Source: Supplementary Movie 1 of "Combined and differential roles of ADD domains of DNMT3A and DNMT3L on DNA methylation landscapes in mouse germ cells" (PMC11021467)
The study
The authors make mice with amino acid substitutions in the ADD domain of DNMT3A, of DNMT3L, or of both. These two proteins work together to deposit DNA methylation in germ cells, and their ADD domains bind histone H3 that is unmethylated at lysine 4. The authors examine the fertility, gonads, oocytes and spermatozoa of these mice.

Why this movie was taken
It is the wild-type sample in a set of four movies of spermatozoa obtained from the epididymis; the other three show the DNMT3L mutant, the DNMT3A mutant and the double mutant. The picture is a single greyish transmitted-light view; no fluorescent marker is mentioned and no labels are visible in the two frames supplied. The round objects in the field are not identified by the paper. The file has 126 frames; frame interval, playback speed, magnification and scale are not given, nor is the exact preparation of the filmed sample.

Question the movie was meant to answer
How do wild-type spermatozoa look and behave in this preparation, including whether and how they move, as a reference for the mutant samples?

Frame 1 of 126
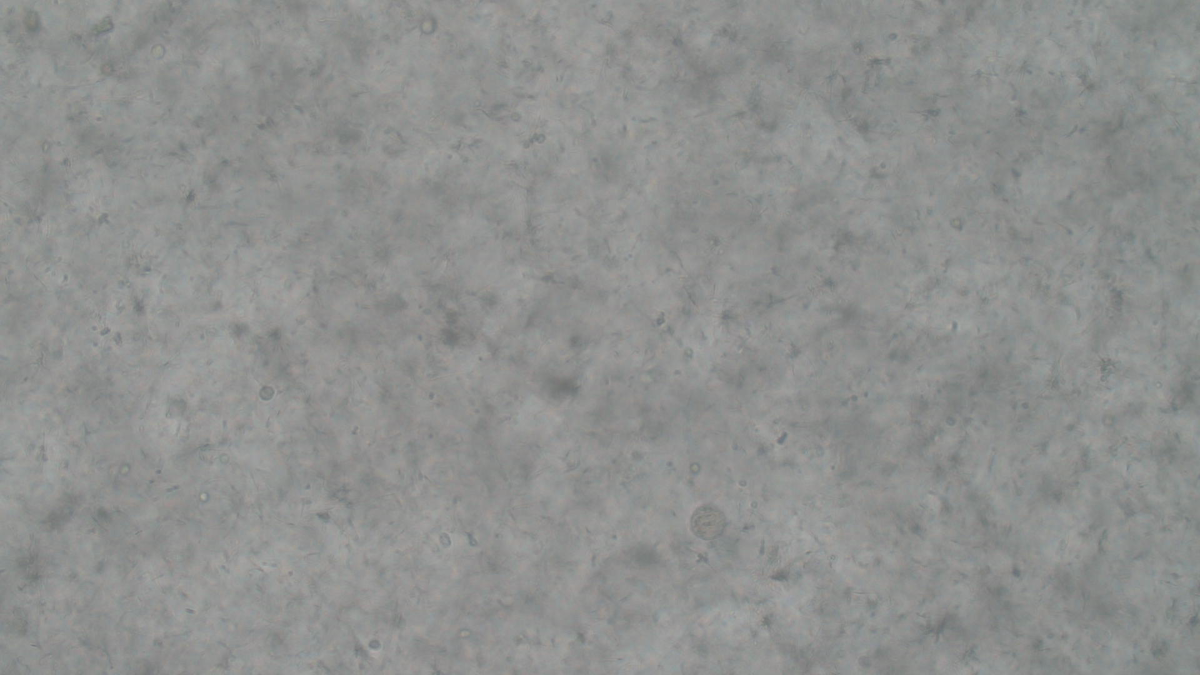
These are wild-type mouse spermatozoa from the epididymis, the end product of a germline in which DNMT3A and DNMT3L are intact. Each mature sperm carries tightly packed DNA in a hooked head, behind which a mitochondria-lined midpiece leads into a long flagellum bent by dynein motors. From other work, sperm stay largely quiescent in the epididymis; bicarbonate and calcium in suitable medium raise cAMP and switch on vigorous beating. DNMT3A and DNMT3L act much earlier, methylating DNA in fetal prospermatogonia, and loss of DNMT3L leads to meiotic failure (PMC2212652). The movie therefore tests a distant outcome: whether the germline yielded sperm, and whether they move, as a baseline for the ADD mutants.

Here the germline has evidently delivered many cells: small dark bodies, probably heads, and fine threads consistent with flagella crowd the field, lying in varied directions. Some are already gathered: a small dark knot right of centre carries a fan of threads, as sperm joined at their heads would, and blurred dense patches, one about as wide as the large sphere, suggest more groups at other depths. That sphere is granular and much larger than any sperm head, perhaps a shed immature germ cell or an epididymal cell, while the small rings could be cytoplasmic droplets, blood cells or bubbles. Head shape is not resolved well enough to judge, and one frame cannot tell beating sperm from still ones.

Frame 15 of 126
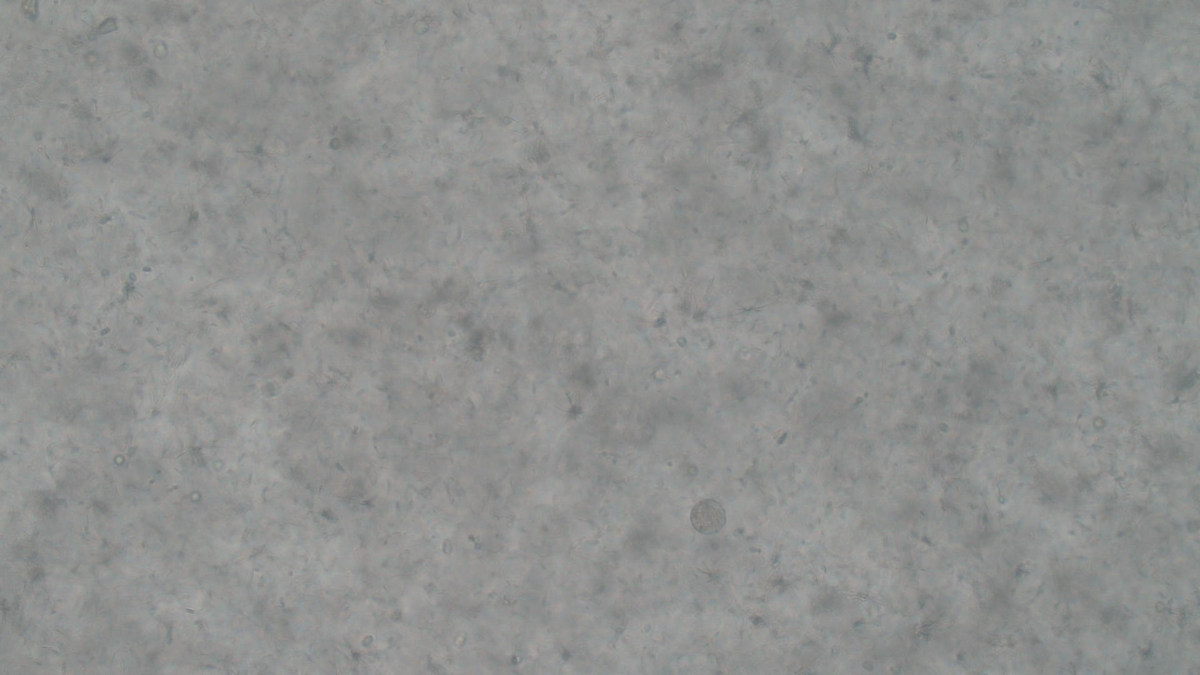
The wild-type sperm are motile: the small dark bodies and fine threads rearrange throughout the field from one sampled moment to the next, while the large granular sphere barely moves. A current would have carried everything the same way, so the sperm are most likely driving themselves with beating flagella. Some of them work in groups. Near the centre a small knot comes away from a diffuse patch; threads trail below it at first and fan out above it a few frames later, as tails would on sperm joined at their heads. A similar star-shaped knot right of centre shifts about two-thirds of a sphere width toward the centre, its threads changing as it goes. Some small rings also shift or slip in and out of focus, as passive bodies would when neighbouring flagella stir the fluid.

Not every cell joins in: a few dark bodies keep their places exactly, perhaps dead or stuck sperm, or debris. From other work, such beating needs dynein fuelled by ATP, much of it from glycolysis along the mouse sperm tail, with soluble adenylyl cyclase and PKA raising beat frequency. Single sperm cannot be followed for long here, so forward swimming cannot be separated from beating in place.

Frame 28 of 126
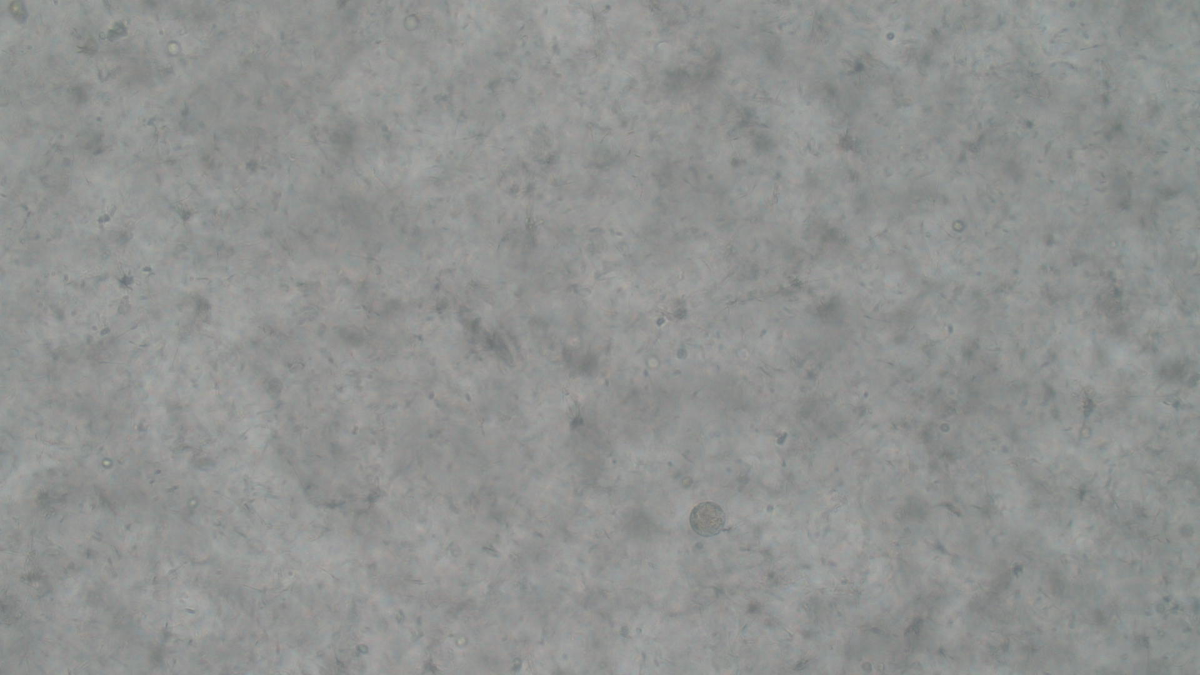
The wild-type sperm stay active: the fine threads take up a new arrangement at every sampled moment, so their flagella are probably still turning ATP into dynein-driven bending. The small rings support self-driven motion over bulk flow. Some shift slightly one way, others the opposite way, and several hardly move, as expected if they are passive bodies nudged by local stirring. The granular sphere also holds its place. A thin dark body now lies against its edge, possibly a sperm passing or briefly touching; nothing yet shows that it has bound.

The star-shaped knots behave as sperm stuck by their heads with tails still free to beat. The one just below the centre stays nearly in place while the threads fanning from its upper side change angle from frame to frame. The one right of centre keeps moving, a further half sphere width toward the centre, and comes close to a small dark body that has not moved at all. Whether such groups propel themselves or are carried by stirred fluid cannot be told. Progressive swimming by single sperm remains unproven, because they still cannot be tracked.

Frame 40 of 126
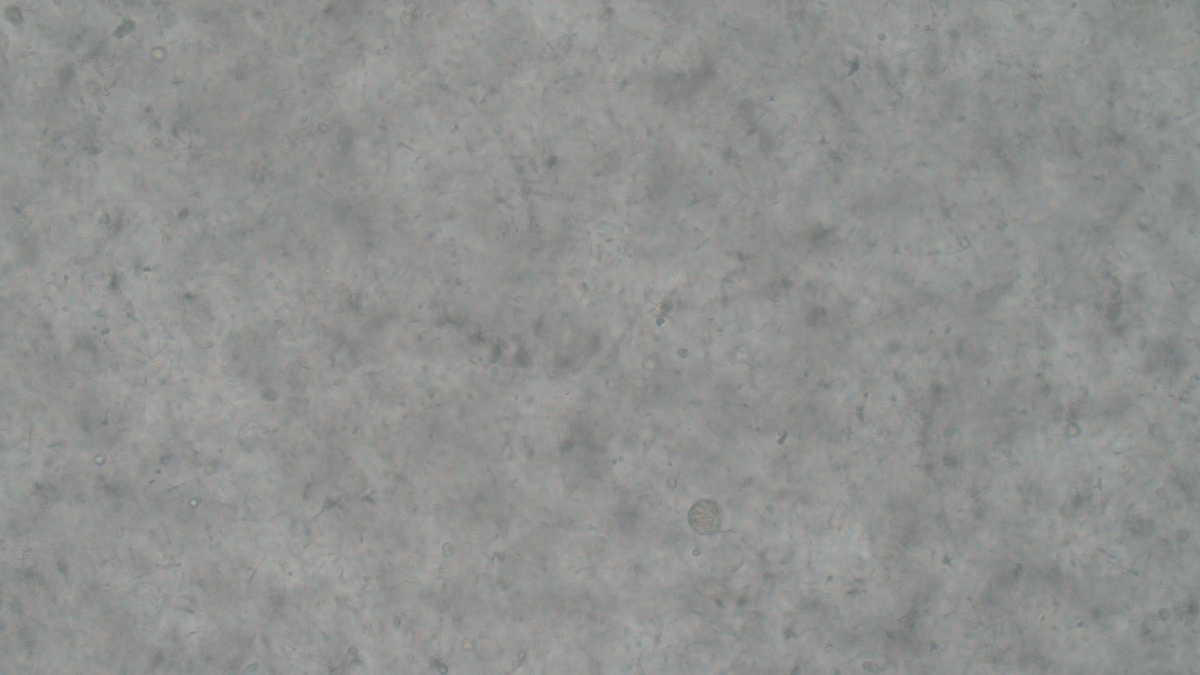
The wild-type sperm keep moving, and their activity now appears to be slowly reworking a loose group near the centre. Over the interval its smudged, slanting streak gradually resolves into a row of separate dark clumps. Probably several small knots of sperm are being shifted or turned by their own flagella and their neighbours', although a change in depth could also separate them to the eye. Around this group, the fine threads change at every sampled moment, so bending is much faster than the group's rearrangement.

The knots also travel and change depth. The star-shaped one just below the centre sinks down the field by about two-thirds of a sphere width while it blurs, so it is suspended rather than fixed to the glass. The one right of centre edges closer to the small immobile body, its tails still flickering. The thin rod at the sphere's edge, by contrast, keeps its place there, one end on the sphere and the other pointing away, while free threads nearby are replaced. A sperm passing by would have gone, so it is probably a sperm held at its head. The granular sphere barely moves. Forward swimming by single sperm remains unresolved.

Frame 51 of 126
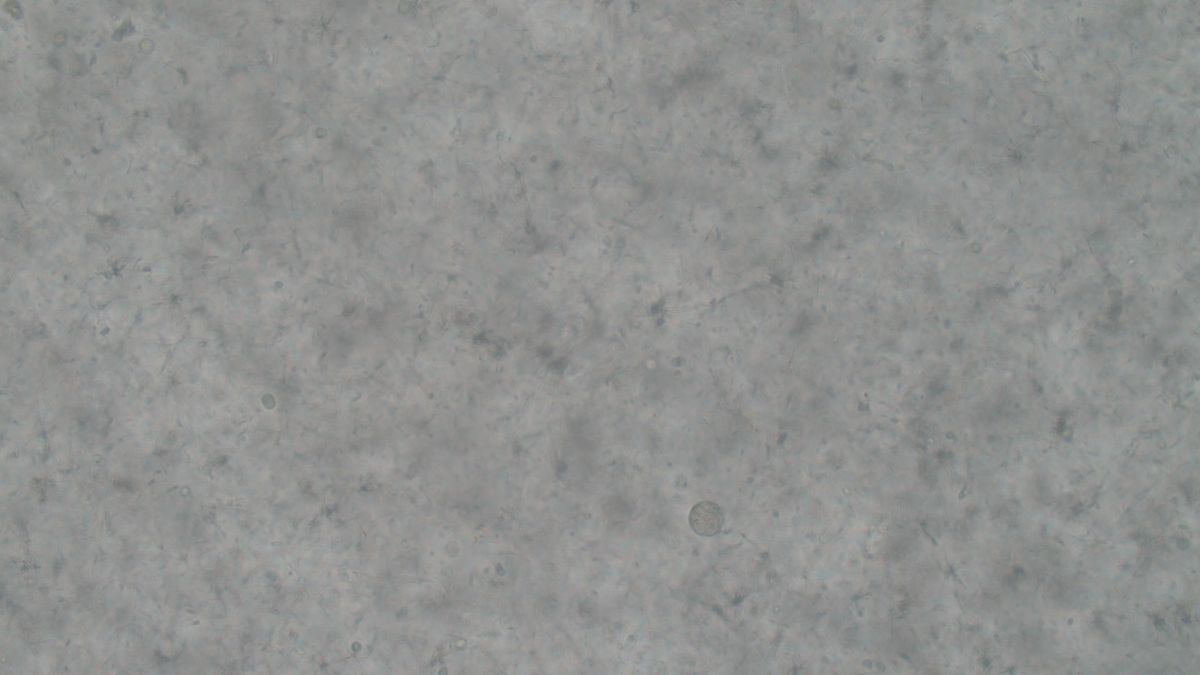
The motile sperm keep beating while their loose groups change shape more slowly. Right of centre, a diffuse clump sharpens into a compact dark body, and a thin, nearly straight strand running from it toward the star-shaped knot nearer the centre becomes distinct again. A similar strand lay beside this clump in earlier frames, fading and returning, so it has come back into focus rather than formed now. It holds its shape while the surrounding threads keep changing, so it is unlikely to be one freely beating flagellum. It may be aligned sperm, or a thread of epididymal mucus or released DNA. Clump, strand and knot all creep the same way, toward the centre, and nothing shows them pulling on each other. The knot itself is now clear: a dark core with a fan of tails that changes at every frame.

The central row of clumps stays loose: its spacing shifts, then its members blur again, which suggests weak association rather than a firm aggregate. The rod at the edge of the granular sphere is still there, which strengthens the case for a held sperm, and the sphere stays put. Small rings still drift by different amounts and in different directions. No individual sperm can be followed swimming forward.

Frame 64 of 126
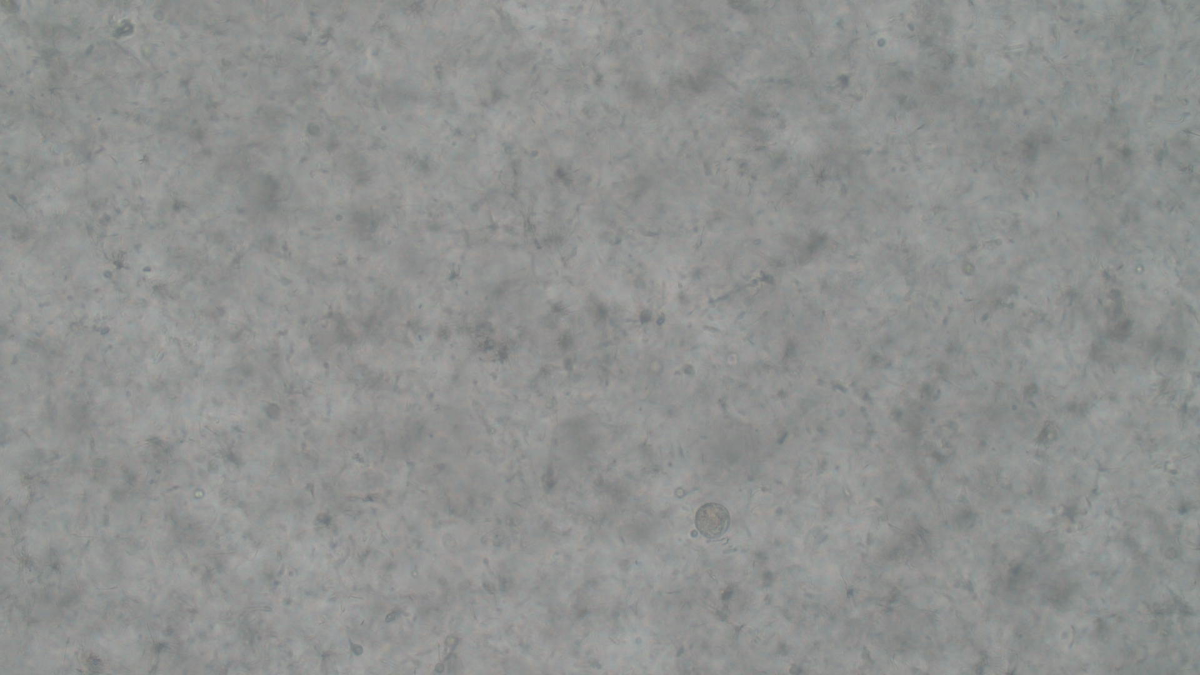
The wild-type sperm remain active, with fine threads rearranging at every sampled moment, while slower changes continue in the material around them. Near the centre, two dark bodies now stand side by side. One is the small immobile body; the other is the star-shaped knot of sperm, which has continued past it by about a third of a sphere width. The slanting strand has thickened but keeps nearly its full length, with its clump drifting the same way; the wider gap to the knot comes from the knot's own movement. A taut tether between them is therefore unlikely, and several aligned sperm or a piece of mucus more likely.

Farther right, a small ring stays near the end of a dark clump as both creep slightly down the field. The ring may be caught among tails, though local fluid motion could carry both. Several other rings shift down by unequal amounts while others barely do, so a weak, uneven current may add to stirring by the sperm. The rod at the granular sphere's edge is lost partway through, by which time other thin rods lie just below the sphere; the held sperm may have come free or turned out of view. The sphere itself moves only slightly. Forward swimming by single sperm remains unresolved.

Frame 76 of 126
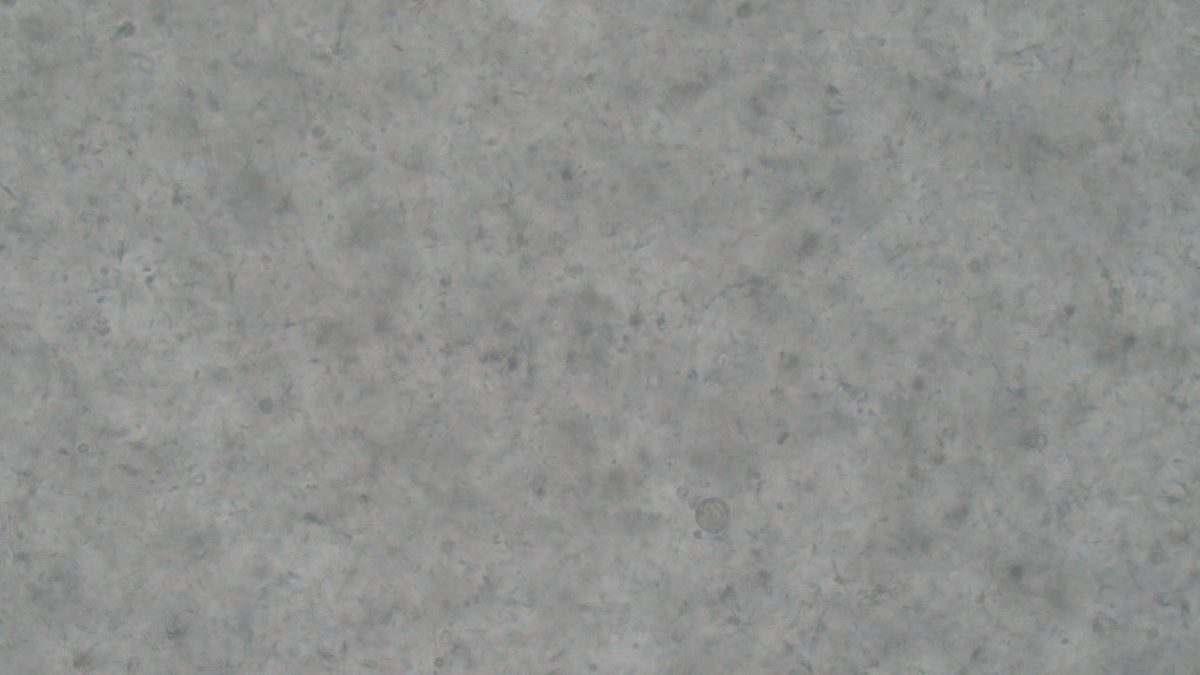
The wild-type sperm are still beating, with fine threads rearranged at every sampled moment and no clear loss of activity. Groups held at their heads show it best: toward the lower left, a compact clump opens into a dark core with a fan of long threads, some sharply bent, which change shape from frame to frame, so its drawn-out look is tails coming into view and moving. Near the centre, the star-shaped knot edges farther from the small immobile body, so the widening gap is the knot's movement alone; a fine thread spans the gap in some frames, perhaps a tail or mucus. The slanting strand right of centre keeps drifting toward the centre with its clump, becoming flatter and fainter at its lower end while the upper part stays dark. That favours a suspended strand or aligned sperm turning or leaving the focal plane over a fixed tether.

The spiky cluster left of centre loses some of its outline but keeps its place. The granular sphere barely moves, with a small body at its lower edge and a ring close by; the ring stands clear of the sphere's edge by nearly half a sphere width. They may simply be sitting in quiet fluid. Forward swimming still cannot be demonstrated.

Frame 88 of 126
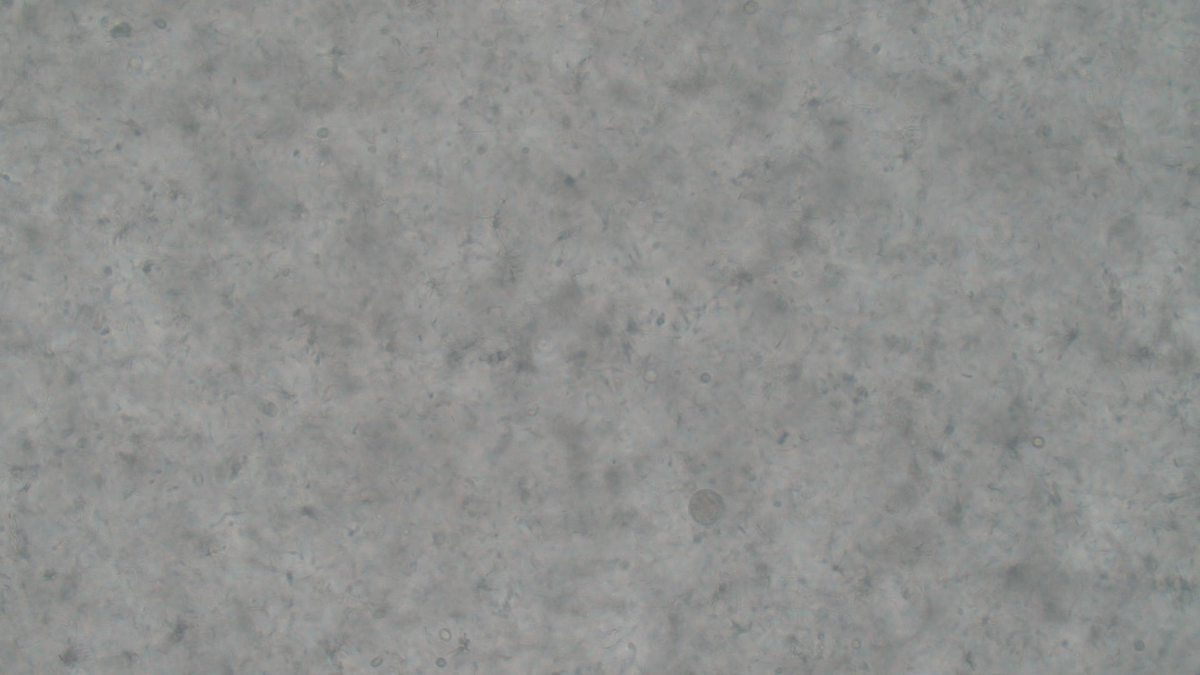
The wild-type sperm keep beating around held heads: in the cluster left of centre, dark knots keep roughly the same place while the fine projections around them change at every sampled moment, and by the end it again reads as a spiky row. Nearer the centre, a second dark knot with its own fringe of threads comes into view and moves toward the star-shaped knot beside the immobile body. By the end they are less than a sphere width apart. The first knot has almost stopped, so most of the approach is made by the newcomer, travelling opposite to the first knot's earlier drift. Opposed movements like this are hard to explain by one current; the knots may be pushed by their own tails or by converging local flows.

The granular sphere shifts slightly and darkens. Because other round bodies pale or sharpen, small changes in depth or focus are likelier than a change inside the cell. The ring near the sphere's upper edge fades but stays in about the same place, so its fading says little about attachment. Sustained beating is supported, but forward swimming is not shown.

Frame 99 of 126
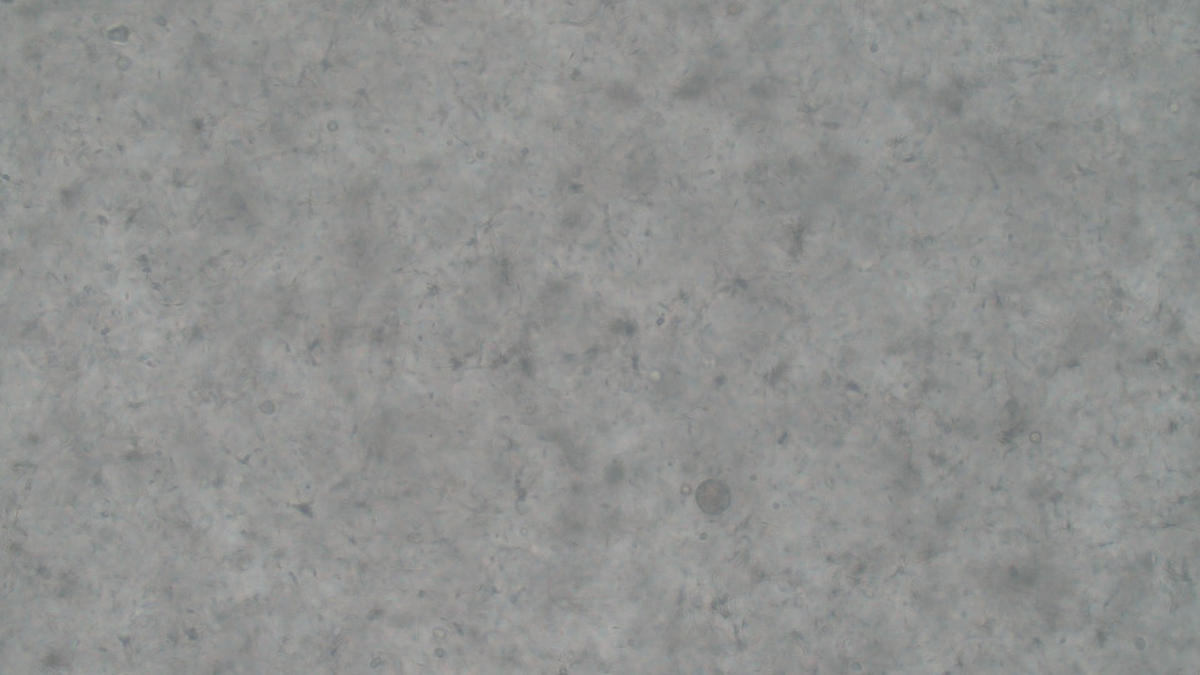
Two groups of wild-type sperm join while their tails keep beating. Near the centre, the newcomer knot closes the remaining gap of about three-quarters of a sphere width to the star-shaped knot; they lie side by side for several frames, then overlap as one dark body by the end. Both stay dark and fringed as the gap shrinks steadily, so they probably met, although two knots overlapping at different depths could look similar. From other work, head-to-head agglutination occurs in many mammals and agglutinated bull sperm stay motile (PMC7463926), and mouse sperm tether loosely to each other (PMC4354980). Below the pair, a round body drifts away from the central region, against the first knot's earlier course, so no single current carries everything.

The ring beside the granular sphere sharpens. The gap between them stays similar, but the sphere creeps up the field by about a quarter of its width while the ring moves slightly the other way, so they are neighbours at changing angles rather than a rigid pair. Fine threads rearrange everywhere at every sampled moment, and several dark bodies hold their places among them. Forward swimming by single sperm remains unresolved.

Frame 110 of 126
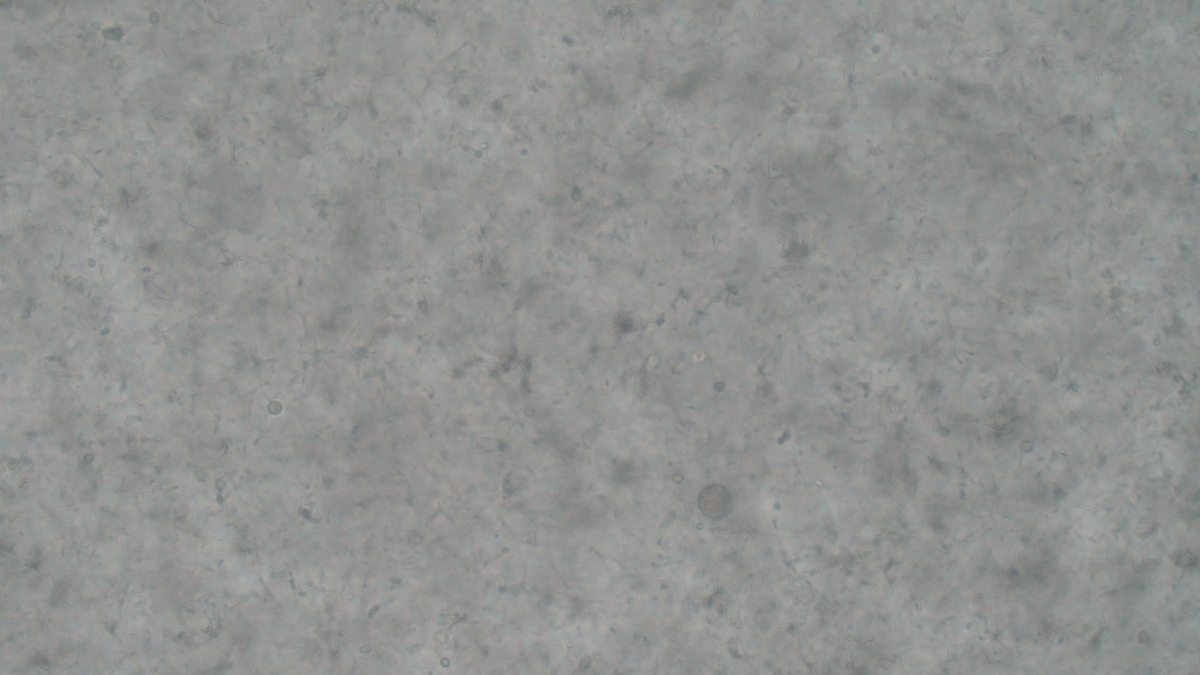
The wild-type sperm keep beating, and the two knots that came together near the centre now behave as one. Their joined core is dense and nearly still, and a crown of fine tails stands out around it and changes at every frame, so heads are probably gathered inside with dynein still bending the tails outside. From other work on deer mice, sperm in larger groups push against one another and gain little speed (PMC4123693), which would fit a crowded star that beats but hardly travels. The spiky cluster left of centre keeps its dark core while its projections change repeatedly, again consistent with loosely held sperm. Right of centre and higher up, an upright brush-like clump shortens into a compact body and settles slightly lower, probably as its sperm turn or change depth.

A ring still lies near the granular sphere, but the gap between their edges has more than doubled, which weakens the case for attachment and favours local stirring. Far to the left, another ring edges sideways and sharpens while the dark clump below it stays put, so they are not carried together by one current. Forward swimming by individual sperm remains unresolved.

